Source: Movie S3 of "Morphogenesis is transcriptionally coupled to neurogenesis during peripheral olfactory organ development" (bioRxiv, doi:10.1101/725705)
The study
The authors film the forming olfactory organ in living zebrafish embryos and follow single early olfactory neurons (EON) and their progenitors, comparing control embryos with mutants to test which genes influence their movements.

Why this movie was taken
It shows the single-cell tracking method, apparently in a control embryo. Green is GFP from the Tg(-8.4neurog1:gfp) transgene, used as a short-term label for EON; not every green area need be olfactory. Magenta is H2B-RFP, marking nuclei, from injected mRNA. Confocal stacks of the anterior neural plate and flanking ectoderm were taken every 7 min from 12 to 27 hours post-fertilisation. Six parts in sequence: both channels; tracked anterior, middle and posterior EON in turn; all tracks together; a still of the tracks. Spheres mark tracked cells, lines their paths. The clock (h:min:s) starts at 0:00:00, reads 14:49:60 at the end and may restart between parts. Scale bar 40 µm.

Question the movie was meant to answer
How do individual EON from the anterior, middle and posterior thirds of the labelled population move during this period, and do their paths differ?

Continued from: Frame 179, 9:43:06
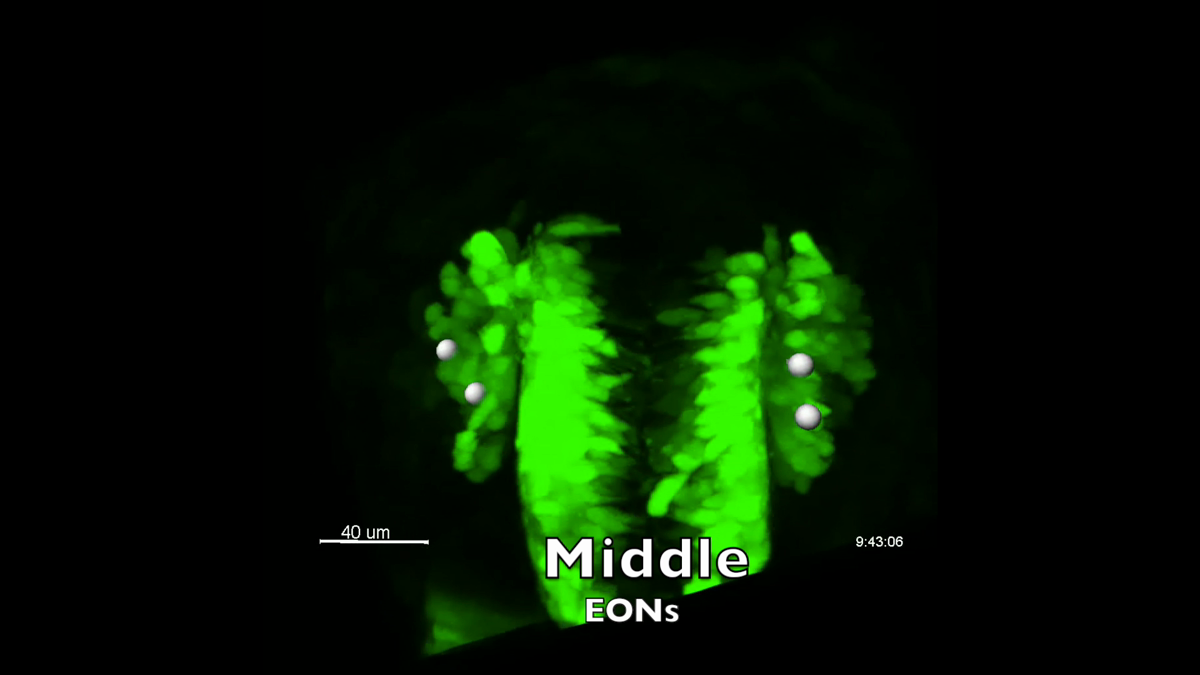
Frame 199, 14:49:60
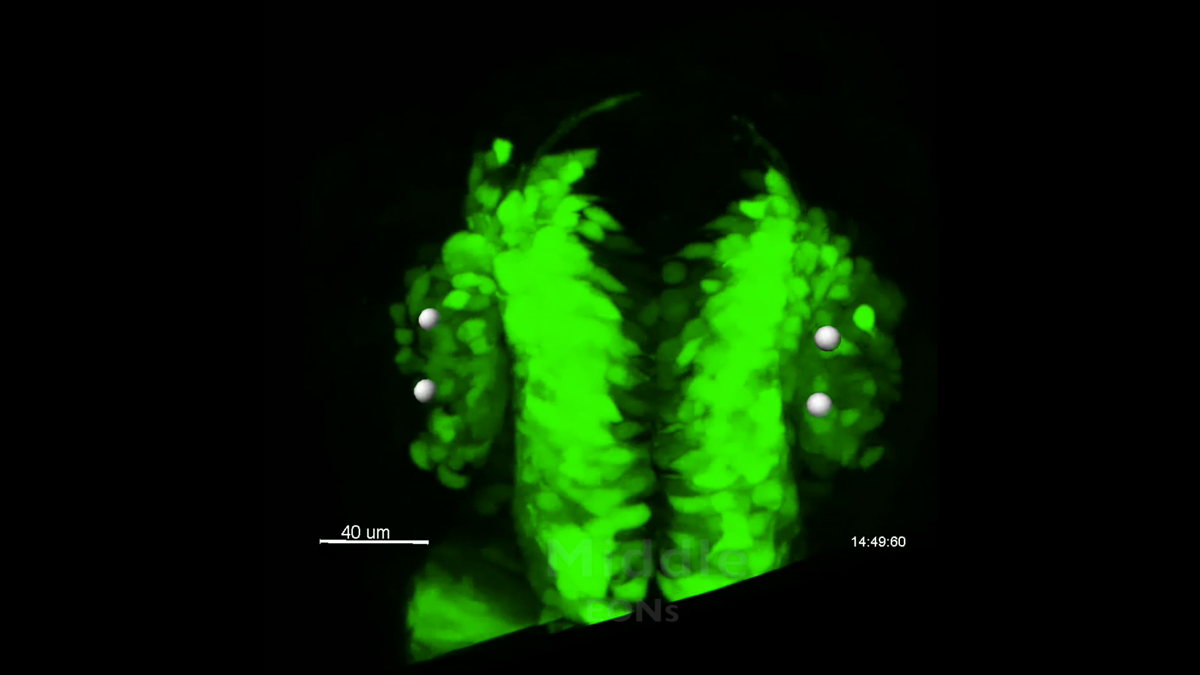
The middle EON have joined the placodes and stop retreating. They now mostly spread outward as each organ rounds up. The right cells drift back about 4 µm more, then from about 12 h turn forward, ending 4–10 µm ahead of where they began. The placode's rear shifts forward by roughly 7 µm, so shared tissue movement explains much of this reversal.

The left cells rearrange individually. The front one creeps forward about 11 µm although the placode's rear does not follow. The rear one holds its level but moves 18 µm outward, mainly between 11 and 14 h, going from about 10 µm inside its neighbour's lateral position to just level with it or slightly outside. The brain edge beside it shifts only 1–2 µm, so pushing by the brain is unlikely. The placode's outer margin moves out about 12 µm over the same hours, so most of this displacement could be the widening of the whole organ, with some local rearrangement added.

Neighbours on both sides separate, from about 19 to 25–27 µm. This revises my picture of graded retreat compacting the placode: that phase ends, and spreading and widening follow, although movement in depth is hidden in this projection.

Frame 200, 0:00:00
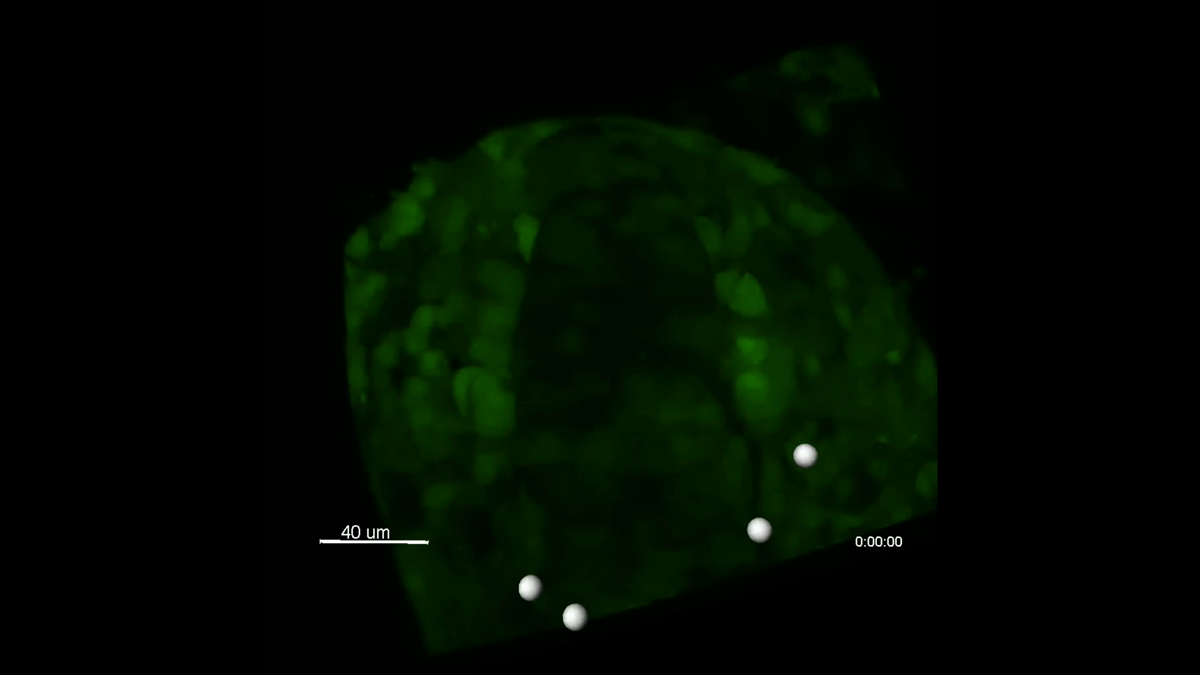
The movie returns to about 12 hpf and, by the stated order, now follows four posterior EON, which begin mostly behind the future organ. Three lie about 20–50 µm behind the level where the placodes end at 27 hpf, and the front right cell lies near that boundary. If they join the placodes, they should travel forward, opposite to the anterior cells' main retreat, and outward by roughly 20–45 µm.

The two sides do not match. The left pair starts about 40 µm farther back and closer to the midline than the flanking neurog1 strip, overlapping the neural plate's edge in projection. Embryo tilt and choice of cells may contribute, and depth is hidden. GFP around all four barely exceeds background, so they are probably progenitors or newly specified EON.

My early doubt about convergence from behind therefore rested partly on a cluster outline that could miss such dim cells. No path has formed yet.

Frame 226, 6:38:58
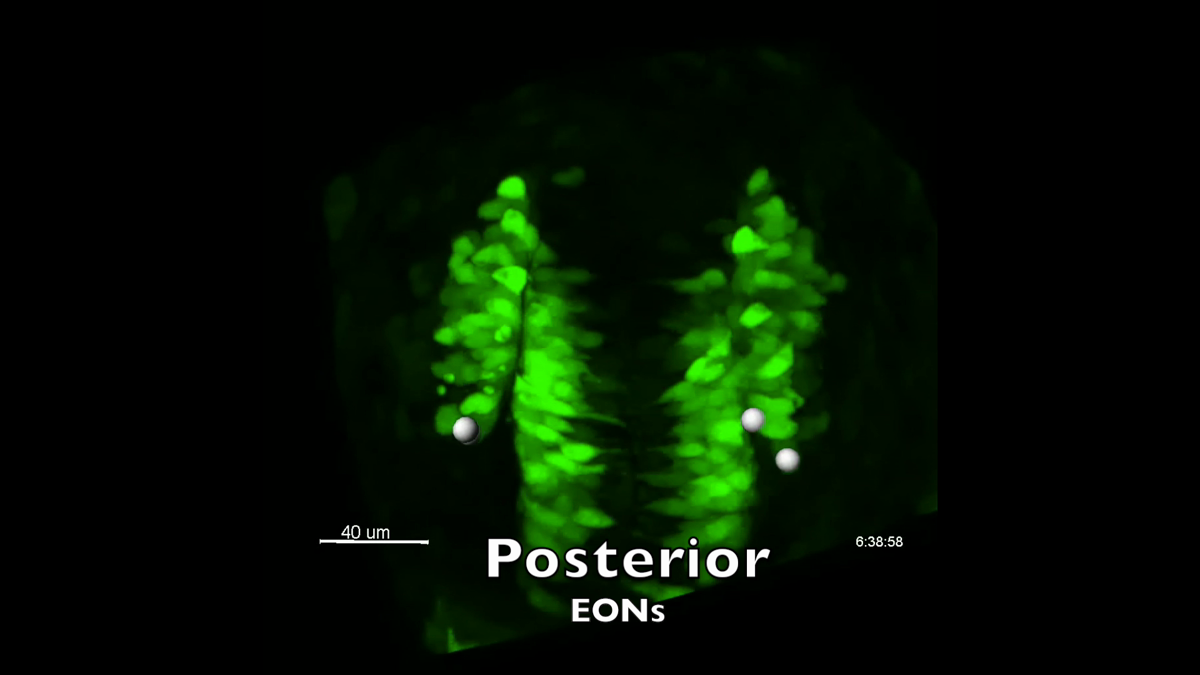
The posterior EON run forward to the placode's rear, opposite to the anterior cells' retreat, so convergence from behind is now evident, correcting my early reading. The left cells advance about 59 and 69 µm, most of it within 3 h and up to 34 µm in the first hour, then almost stop. Nuclei around them also stream forward, by about 15 µm in the first hour and 22 µm by 3 h, so tissue flow carries part of the run. Concerted forward movement of placode and forebrain cells at these early stages is known from other work (PMC5561127). The cells still gain about 35 µm on their surroundings, which points to migration of their own, perhaps chemokine-guided.

On the right, the rear cell advances about 41 µm against about 14 µm of local flow and passes inside its neighbour. That cell first goes forward 17 µm, then falls back to its starting level, much as the tissue around it does. Neighbours thus respond individually, as anterior EON do.

The left cells also move 24–40 µm outward, skirting the brain's edge, whereas the right cells shift 2–7 µm inward, contrary to my prediction. Most of the left advance precedes strong brain reporter, and three cells now lie at the GFP-positive rear; the outer right one remains just behind.

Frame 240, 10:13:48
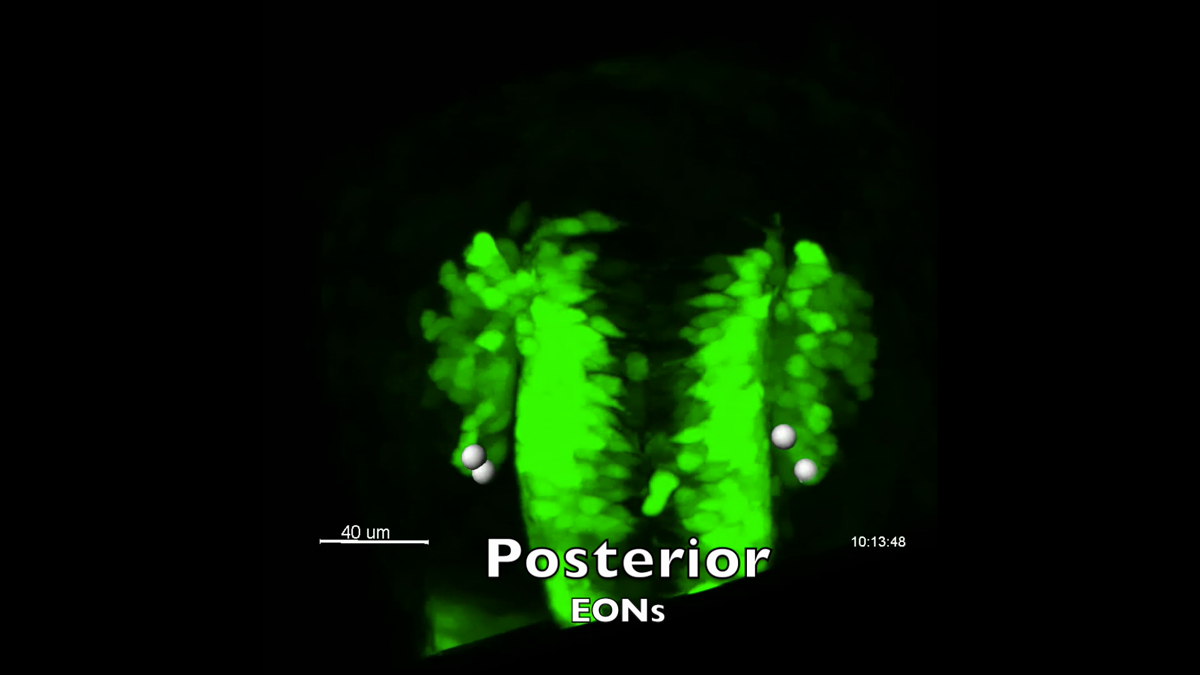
The posterior EON stop advancing and drift backward with the placode, so convergence now comes mainly from the front. The left pair stays close together and retreats about 10 and 16 µm at 3–5 µm/h, against up to 34 µm/h during its forward run. The placode's rear shifts back about 14 µm alongside, so the cells are probably carried by tissue movement rather than reversing actively.

The right cells retreat only 4–6 µm, while the placode's front withdraws over 20 µm on both sides. They behave almost as a fixed rear boundary toward which anterior and middle cells close. The outer right cell, previously just behind the cluster, now lies within its GFP-positive rear. It barely moved back, so the reporter probably spread to late-expressing cells there.

Laterally, the right cells move 6–12 µm outward, much as the placode's outer margin does and mostly more than the brain edge. The left cells shift 3–6 µm inward, again contradicting uniform pushing by the brain.

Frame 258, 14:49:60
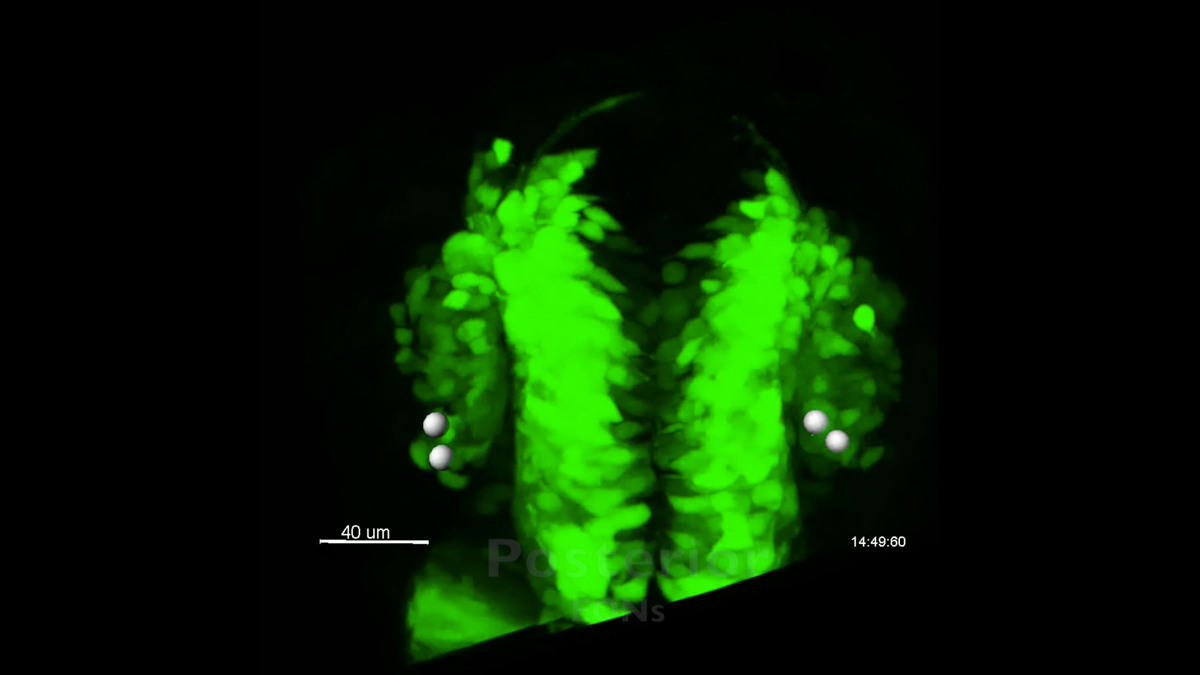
The posterior EON have settled at the back of the placodes, and their late movement is mainly outward, as each organ widens. All four move 12–16 µm outward, close to the 10–12 µm shift of the placode's outer margin. The brain edge beside the left pair hardly moves, so tissue-wide rounding or local rearrangement explains this better than pushing by the brain.

Along the body axis, the left cells finish drifting back by about 12 h, then turn forward by roughly 10 and 16 µm while the placode's rear stays put, and they spread apart from about 6 to 12 µm. On the right, the outer cell advances from about 11 h and draws nearly level with its neighbour, and both then move forward. The right rear also shifts forward by some 6–8 µm, so part of this is shared flow.

GFP-positive cells now lie behind the left pair. This qualifies my "fixed rear boundary": tracked posterior cells mix locally, much as middle EON do.

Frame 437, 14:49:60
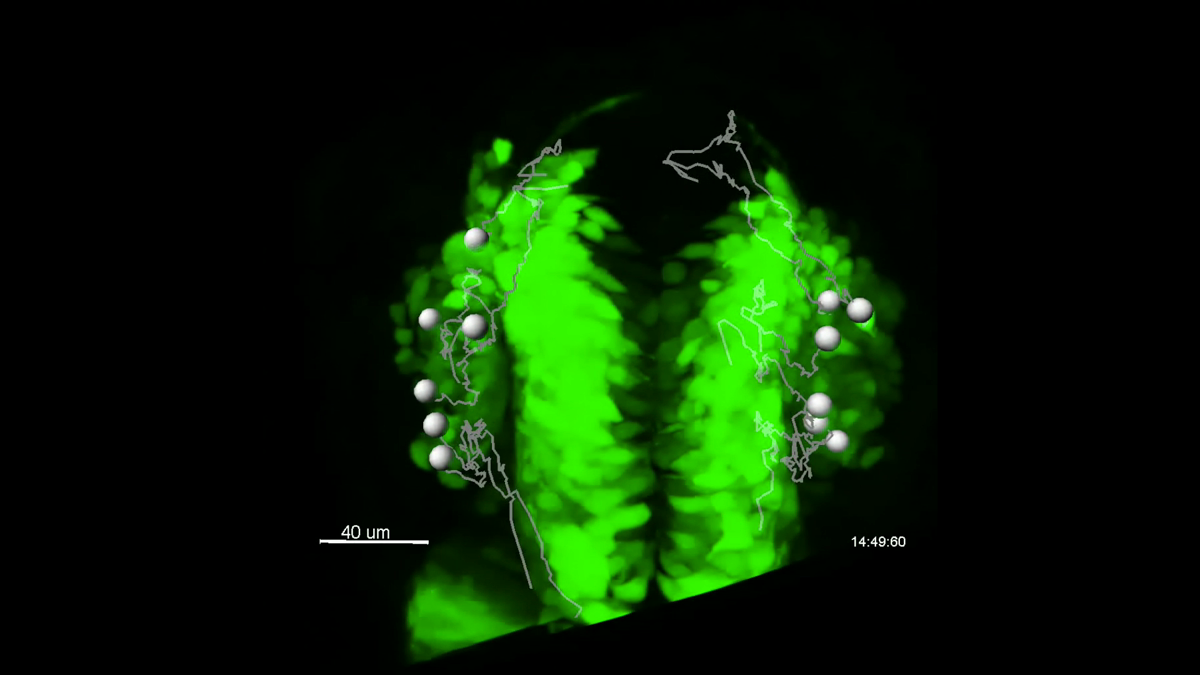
By about 27 hpf the organ has assembled by two-sided convergence, and the combined tracks, which add no new time, show that each third took its own route. Anterior EON travelled backward and outward, by net distances of about 24–52 µm along the body axis. Posterior EON mostly ran forward and outward, up to about 70 µm on the left. Middle EON meandered with less net axial travel and mainly shifted outward. The tracked cells' front-to-back spread therefore shrank from about 160 to 80 µm on the left and 130 to 50 µm on the right.

Long, directed runs followed by tangled paths fit migration giving way to local rearrangement. Front-to-back order largely survives, so mixing is limited, although one left anterior cell ends level with a middle cell. Tracks over the brain mark earlier positions in projection, not cells crossing it. Opposed routes rule out drift alone, but twelve cells in one embryo cannot separate chemokine guidance from tissue forces.

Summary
The olfactory placodes assemble on each side of the forebrain as scattered EON and progenitors converge, then rearrange locally. At about 12 hpf, neurog1 reporter is faint and tracked cells extend from near the front of the neural plate to well behind the future organs. During the first 3 h, left posterior cells run forward about 55 µm, roughly 20 µm of it shared with the surrounding tissue, and then almost stop. By 18.6 hpf, reporter-positive placodes lie beside probable telencephalic cells, which later outshine them.

Anterior cells move backward and outward, most coherently between 18.6 and 21.7 hpf, while middle cells retreat less on the left and posterior cells nearly hold or drift back with the tissue. From about 23–24 hpf, several middle and posterior cells turn forward, spread outward and shift relative to neighbours as the organs widen. By 27 hpf, the tracked cells' front-to-back spread has at least halved. Chemokine guidance is known from other work; this movie shows the movements but cannot identify their cause.

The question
The paths differ by starting position, and the movie answers this clearly for the tracked cells but only partly for the population. Anterior EON travel backward and outward, by net axial distances of about 24–52 µm. Middle EON meander, with little net axial travel and mostly outward displacement. Posterior EON mainly move forward and outward, although one right cell gains only about 6 µm.

The start frames (0:00:00), the 6:38:58 frames and the combined tracks at 14:49:60 show this best. The opposed routes rule out drift alone, and both anterior and left posterior cells move well beyond the nuclei around them. Twelve cells in one embryo, viewed in projection, cannot establish variability, movement in depth, or the balance between active migration and tissue forces.

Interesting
1. Left posterior cells complete most of their run by about 15 hpf, when their reporter is still weak, and gain about 35 µm on the surrounding tissue. Progenitors may become motile before, or just as, Neurog1 output rises, though GFP maturation delays the signal. The timing is fairly certain, the interpretation is not. A live neurog1 transcription reporter with membrane labelling, plus neurog1 mutants, would test it.

2. Neighbours behave individually: one right anterior cell closes 22 µm on a nearly stationary neighbour at 21.7–24 hpf, extends a process about 19 µm ahead of its nucleus, and draws level near 26 hpf. Such late migrants may help round up the organ. The relative movement is clear, but contact and mechanism are not. In earlier work convergence was active and outward movement largely passive (PMC5561127). Mosaic membrane labelling in 3D, and local disruption of myosin or Cxcr4, could separate intercalation, guidance and passive flow.

3. A GFP-positive cell in the left rear placode breaks into small round bodies at about 17.6–18 hpf, most of which disappear within an hour. This looks like death of one EON during assembly. Fragmentation is clear, apoptosis is likely but not reported here. Earlier work found few apoptotic cells and no effect of blocking apoptosis on placode shape (PMC5561127), so a role in shaping is unlikely. Live Annexin V or a caspase reporter would confirm the cause.

